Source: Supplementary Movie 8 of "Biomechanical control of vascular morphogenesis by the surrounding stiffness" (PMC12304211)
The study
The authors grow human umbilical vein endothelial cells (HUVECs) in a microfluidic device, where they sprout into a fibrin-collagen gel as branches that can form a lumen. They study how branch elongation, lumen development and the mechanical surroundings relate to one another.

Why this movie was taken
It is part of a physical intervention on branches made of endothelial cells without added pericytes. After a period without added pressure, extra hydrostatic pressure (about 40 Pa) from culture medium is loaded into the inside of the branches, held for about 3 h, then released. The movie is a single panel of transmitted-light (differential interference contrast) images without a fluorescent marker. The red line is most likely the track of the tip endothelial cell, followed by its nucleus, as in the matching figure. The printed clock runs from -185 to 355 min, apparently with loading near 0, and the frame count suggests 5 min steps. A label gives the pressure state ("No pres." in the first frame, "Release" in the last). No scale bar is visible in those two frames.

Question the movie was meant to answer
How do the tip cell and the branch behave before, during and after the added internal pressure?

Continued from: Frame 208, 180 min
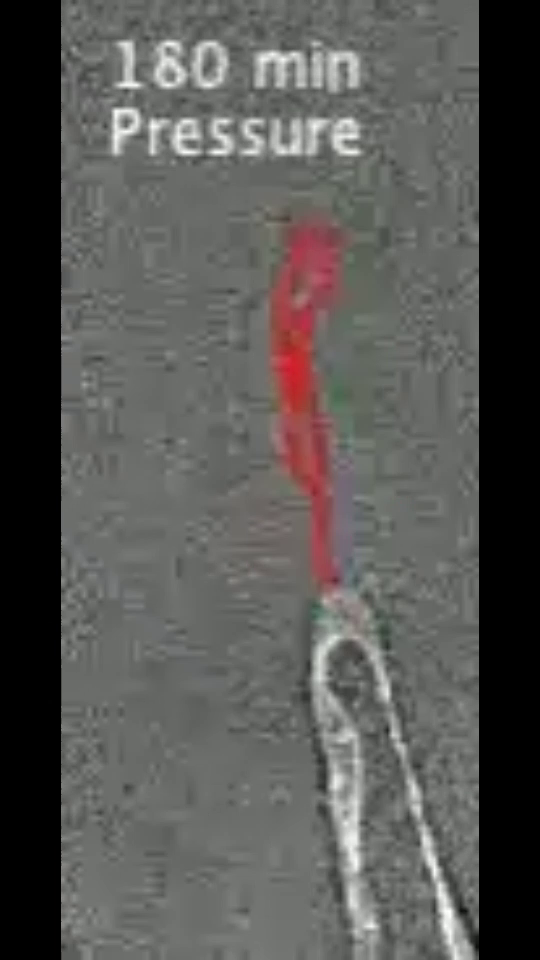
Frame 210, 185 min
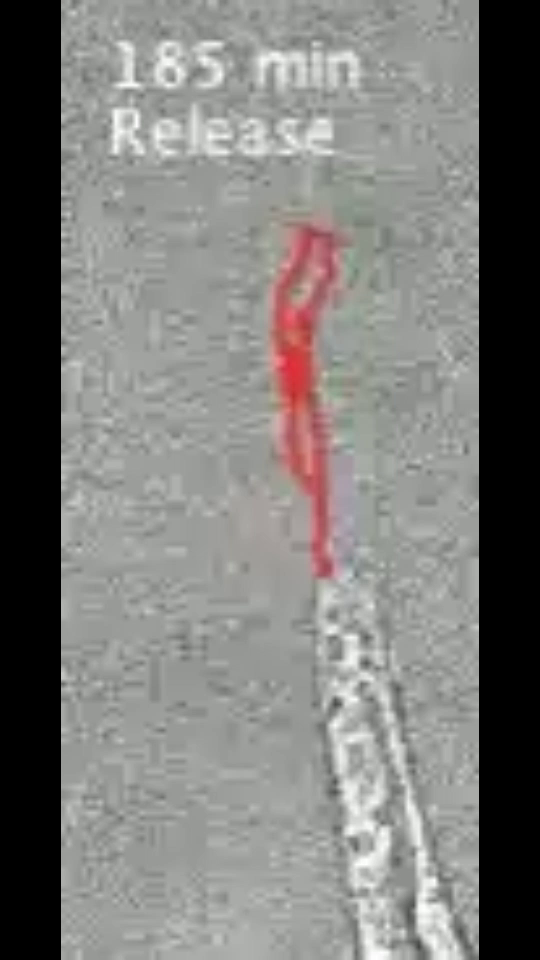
The branch appears to deflate as soon as pressure is released: within one 5 min step, cells thicken into the lumen and largely fill its tipward end. The rounded pocket and smooth arch of the blind cap are replaced by textured cell material with small dark spaces, possibly trapped fluid or vacuoles. Further back, the thick wall broadens inward and leaves only a slit beside the opposite thin wall. The outer width of the stalk falls by roughly 15%, so the gel wall moves in a little, but the thickening cells take up most of the lost space, probably by elastic recoil and actomyosin tension once the load is gone. A contrast change at release may exaggerate the texture.

This fast reversal mirrors the wall thinning at 0 min and supports pressure having held the lumen open and the cells stretched thin. It also strengthens the case that the load persisted throughout the earlier retraction.

Neither the visible front nor the track shows a clear advance yet, so renewed migration cannot be judged.

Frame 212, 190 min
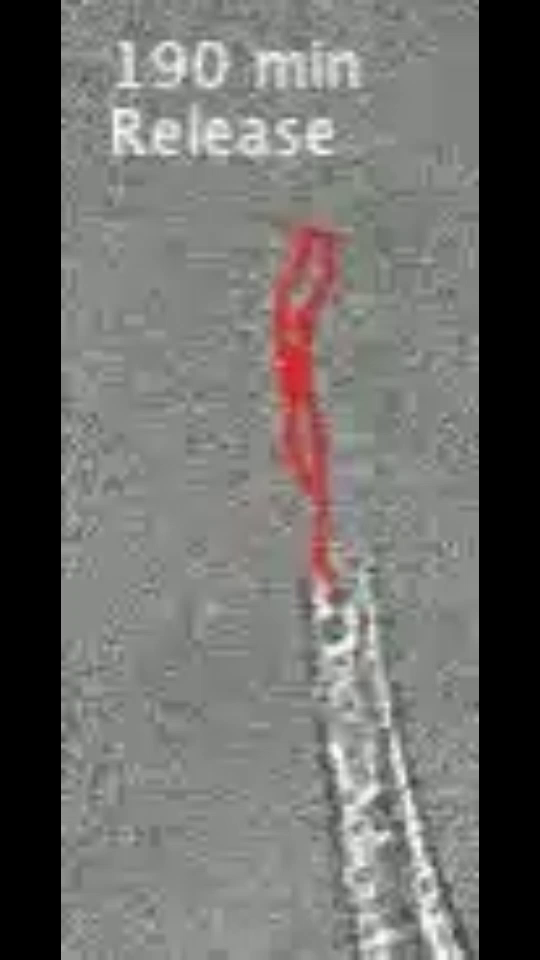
The branch does not keep collapsing after its fast deflation; its cells reshape within a nearly unchanged outer width. This fits quick elastic recoil followed by slower cell rearrangement without the load. The thick stalk wall, which had broadened inward at 185 min, is now uneven, with short projections separated by a notch. The slit beside the opposite thin wall is wider there and can be traced somewhat further tipward. Fluid is probably being redistributed as cells contract or settle, so release has not permanently sealed the lumen.

Near the front, a rounded dark space stands out within the cell material, possibly trapped fluid or a vacuole. Faint material on the thin-wall side now reaches slightly further tipward, perhaps a new protrusion. The track's end stays beside the front of the cell mass, with no net movement that can be trusted at this scale, so migration has not clearly recovered; a small sideways shift of the branch and a contrast change limit this reading.

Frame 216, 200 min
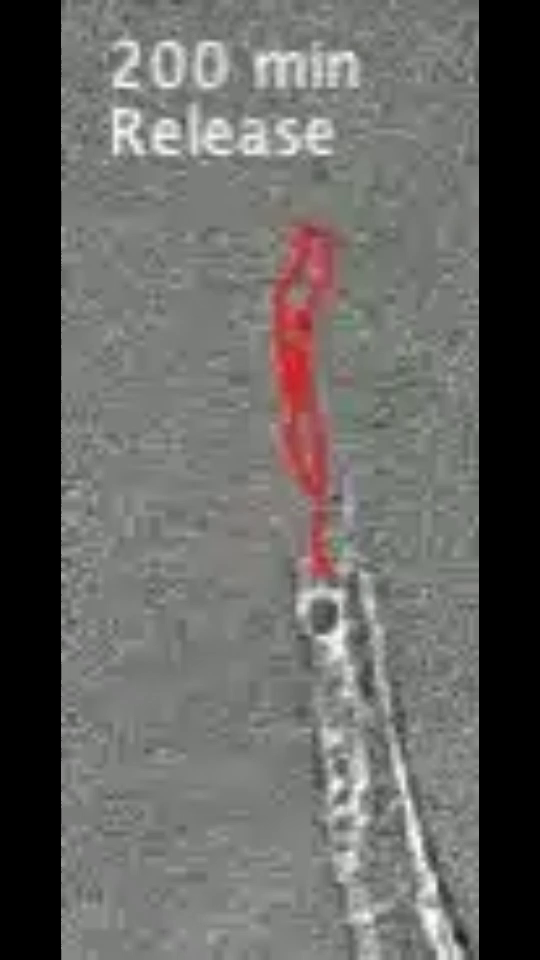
The cells at the front seem to be starting to extend again after release, while the stalk widens and reopens without added pressure. By 200 min faint, thin material reaches ahead of the thin-walled side, probably a new protrusion gripping the gel. The track gives no new tip-cell position here, so nuclear movement remains open, and the small gain could still include recoil or drift.

In the stalk, the thick wall draws into a narrower, more even band with its inward projections mostly smoothed. The slit beside the thin wall becomes clearer and reaches alongside the rounded dark space near the front, and the outer width regains much of what it lost at release, most fully nearer the base. Cells are probably respreading along the gel as fluid refills the space, so the fast deflation was partly a transient narrowing.

That rounded space grows larger and sharper. It could be a vacuole or trapped fluid, but, lying just behind the track's end, it might instead be the nucleus; without a marker I cannot tell.

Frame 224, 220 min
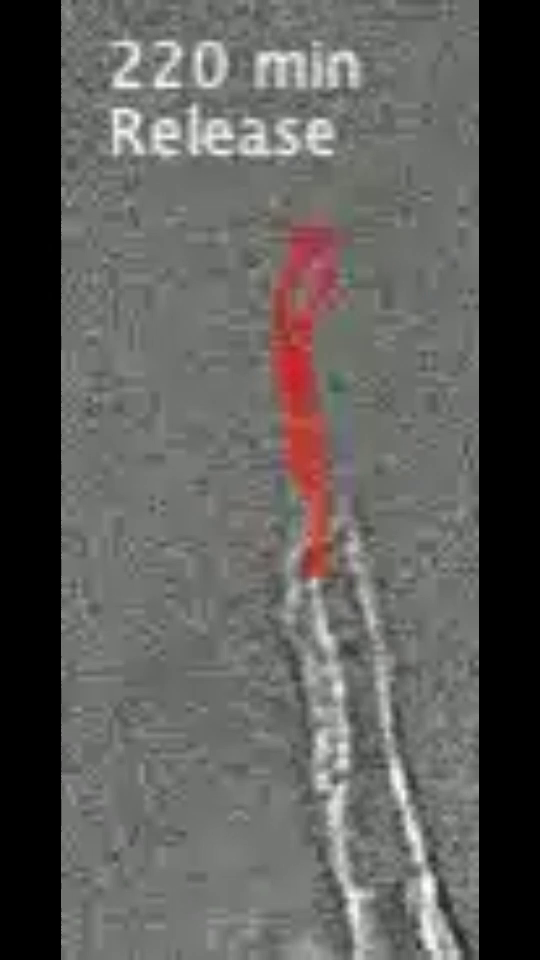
The branch is rebuilding an open lumen and its tip cell moves forward again without added pressure. The slit between the stalk walls widens into a continuous space reaching close to the tip. The thick wall slims, and the outer width also recovers toward the front, so by 220 min the stalk is about as wide as it was under pressure. The textured cell body in that wall loses its small dark pockets, and its base-side end shifts tipward, leaving thin wall behind it. The cell is probably respreading and migrating forward, reversing its baseward drift under pressure. Collapse at release was thus largely transient, and opening does not require the added load.

At the front, cell material gains ground on both sides by 220 min. The track is redrawn over its own older path and thickens well up it by then, so the nucleus has probably returned a third to half of the way it withdrew. Its unmoving base-side end marks only the furthest retreat.

The rounded dark space shifts tipward by 210 min, then is no longer distinct as a large round body. It may have been a vacuole or trapped fluid that emptied, or the nucleus as it moved off.

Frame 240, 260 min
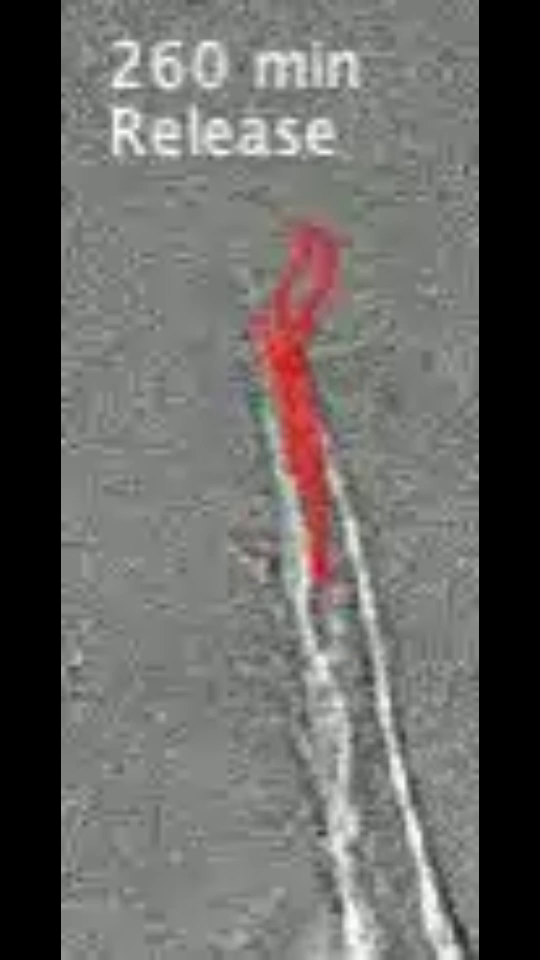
The branch is now re-extending strongly without added pressure, as its tip cell returns along the path it withdrew from. Both walls lengthen tipward beside the older track, while the outer width behind them stays nearly constant. Its track climbs over the old route by 235 min, leaves it slightly sideways, and gains a little more by 250 min. The return is several times faster than the baseline advance, then slows as the cell reaches the edge of its old path. Cells elsewhere can reuse tunnels degraded in the matrix, and that may explain the quick regrowth here.

The thick follower cell does not keep pace. Its tipward part thins, and its bulk lies further toward the base by 260 min, so its apparent forward migration was not sustained. The cell is probably stretching or being left behind as the wall elongates. The lumen stays open beside it, but the track hides its tip. Recovery after release fits earlier work in which pressure-expanded branches shrank and re-elongated on release (PMC9098626), though one branch cannot prove that pressure had hindered advance.

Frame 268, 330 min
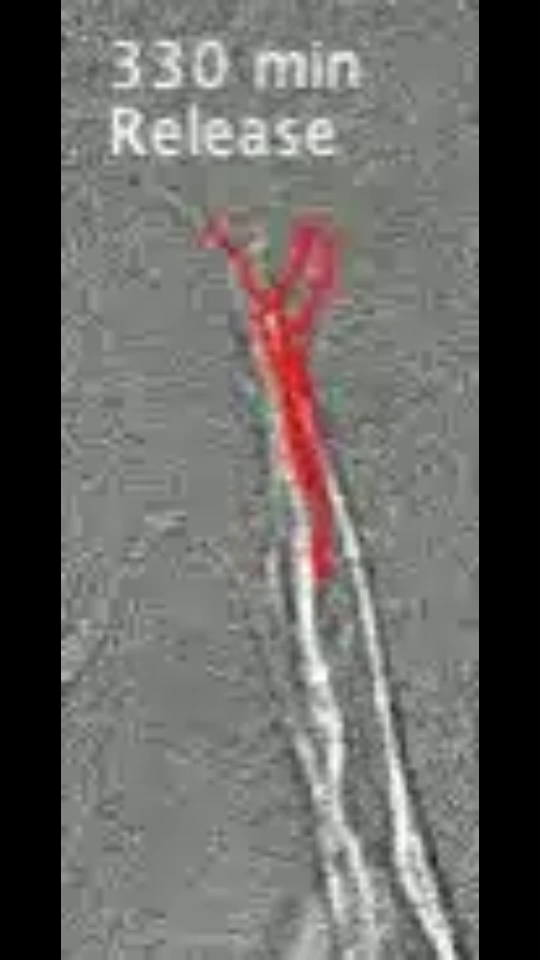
The tip cell now leaves its old path and invades along a new one, regaining nearly all the tipward distance it lost. After no visible gain at the 265 min update, its track advances at 280, 295 and 310 min, at about its baseline pace, and forks away from the earlier route. A fine protrusion extends ahead of it, so the cell is probably gripping and pulling into fresh gel. Reuse of a degraded tunnel can therefore explain only the first, faster part of the regrowth. Around 270 min, a thin side protrusion also leaves the stalk wall and then fades without becoming a branch. From about 265 min another fine process enters from the gel beside the branch, and after 300 min it grows toward it, probably from a neighbouring sprout.

In the stalk, the thick wall resolves into a bright inner edge and a fainter outer strand by 295 min, and a second split opens nearer the base by 330. Cells may be separating or thinning around vacuoles or fluid. In the opposite wall, a thickening spreads tipward from the base, probably a follower cell moving up. The main lumen stays open throughout, so elongation and an open lumen coexist without added pressure.

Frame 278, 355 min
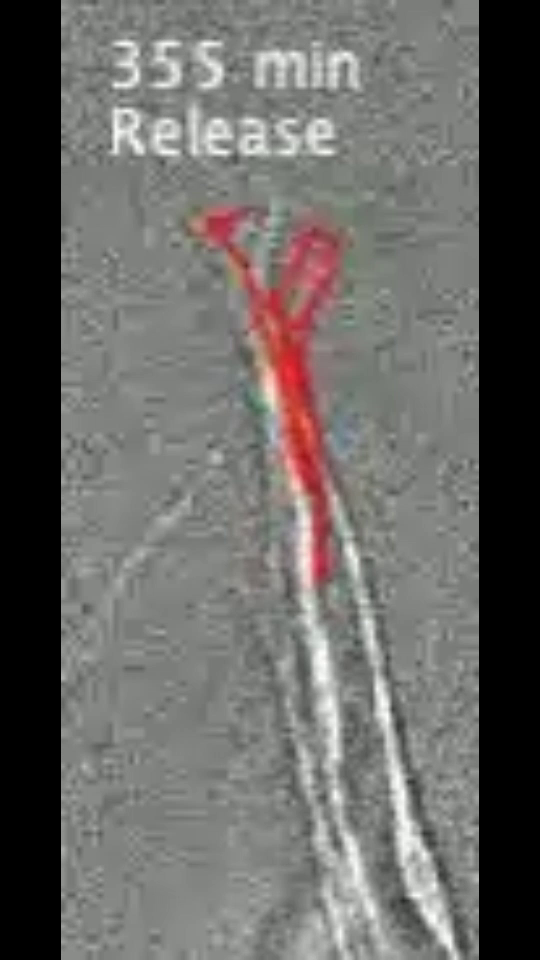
The tip cell slows and probes as the movie ends, instead of extending its new path much further. Its track gains slightly by 340 min, then turns sideways back toward the old route by 355 min. From about 340 min a faint strand grows clearer in the fork between the two routes, on the side toward which the track turns. The nucleus may therefore be shifting toward a second protrusion that tests the gel there. Similar pauses occurred at baseline, so this is not evidence of lost recovery. The separate fine process beside the branch keeps lengthening and ends close to the stalk without visibly joining it.

In the stalk, the two splits within the thicker wall approach each other and join by 350 to 355 min, leaving a long, narrow cleft between a smoother inner edge and the outer strand. This favours two cell layers separating, or fluid spaces fusing, over isolated vacuoles. The thickening in the opposite wall stops spreading tipward and settles into a spindle, probably a follower cell body.

The main lumen stays open. Overall, the branch deflated quickly on release but regained its lumen and its lost length over hours; pressure thus plausibly dilates the lumen while hindering elongation, though this is one branch.

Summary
A tip cell leads this endothelial branch through the gel while follower cells shape the stalk and its lumen. Without added pressure (-185 to -5 min), the tip cell advanced with one clear pause (about -110 to -80 min). The stalk thickened, and a slit-like space opened tipward, repeatedly narrowed by a follower-cell bulge. At loading (0 min), the walls thinned and the interior cleared within 5 min. The base widened by about a fifth, but the middle stalk hardly changed in outer width and then crept only slightly wider. The tip cell's track made its last forward gain by 10 min, turned sideways by 25 min, and from about 40 min nucleus and front retreated together until 180 min, further than the tip cell had advanced since -185 min. The stalk stayed open, so the branch shortened without deflating. On release (185 min), cells filled much of the tipward lumen within 5 min and the stalk narrowed by about 15%. By about 220 min lumen and width had recovered without load, and the tip cell was returning along its old path. It later took a new route, and by 340 min had regained its furthest extent.

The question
The movie answers most of this for one branch: advance before loading, rapid wall thinning at loading (0 to 5 min), delayed retraction under pressure (about 40 to 180 min), rapid narrowing at release (185 to 190 min), then re-opening and re-extension (200 to 355 min). The paper's other movies support the link. A control branch without added load (Supplementary Movie 9) shows similar brightness jumps but no sudden wall thinning, and its tip cell pauses and then keeps advancing. Another branch, loaded a second time (Supplementary Movie 10), clears inside within 5 min, retreats during the hold and partly recovers afterwards. In earlier work with a similar device, raised intraluminal pressure expanded branches and stopped elongation, and release brought immediate shrinkage and re-elongation (PMC9098626). Pressure therefore probably causes the retreat, but this movie alone shows only timing. The track is redrawn about every 15 min, so short pauses and the exact onset of the response cannot be read from it.

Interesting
First, wall thinning took at most 5 min, but clear retreat began only after about 40 min, although the finest leading protrusions may have faded by 15 min. In the earlier work, pressure applied equally inside and outside did not block elongation, which points to cell stretch rather than pressure itself, and stretch kept the actin regulators TOCA1 and CIP4 from the leading edge (PMC9098626). Loss of front protrusion followed by contractile withdrawal would fit the delay here. I am confident of the delay, not of its cause. Live actin, TOCA1 and adhesion reporters during loading, with and without ROCK inhibition and with balanced outside pressure, would test it.

Second, follower cells bulged into or bridged the pressurised lumen (10, 30, 60 and 75 to 80 min), and one thick cell body shifted baseward as the tip retreated. Cells may regulate calibre locally and redistribute along the wall. I am moderately sure of the shape changes, less so of active migration. Mosaic membrane and nuclear labels in 3D would separate migration from passive transport.

Third, regrowth had two speeds. From about 205 to 250 min the tip cell returned along its old path several times faster than its baseline advance; on its new route after 265 min it moved at about baseline pace. A degraded tunnel may have guided the fast phase. This is a guess; labelled matrix, with a protease inhibitor added after retraction, would test it.

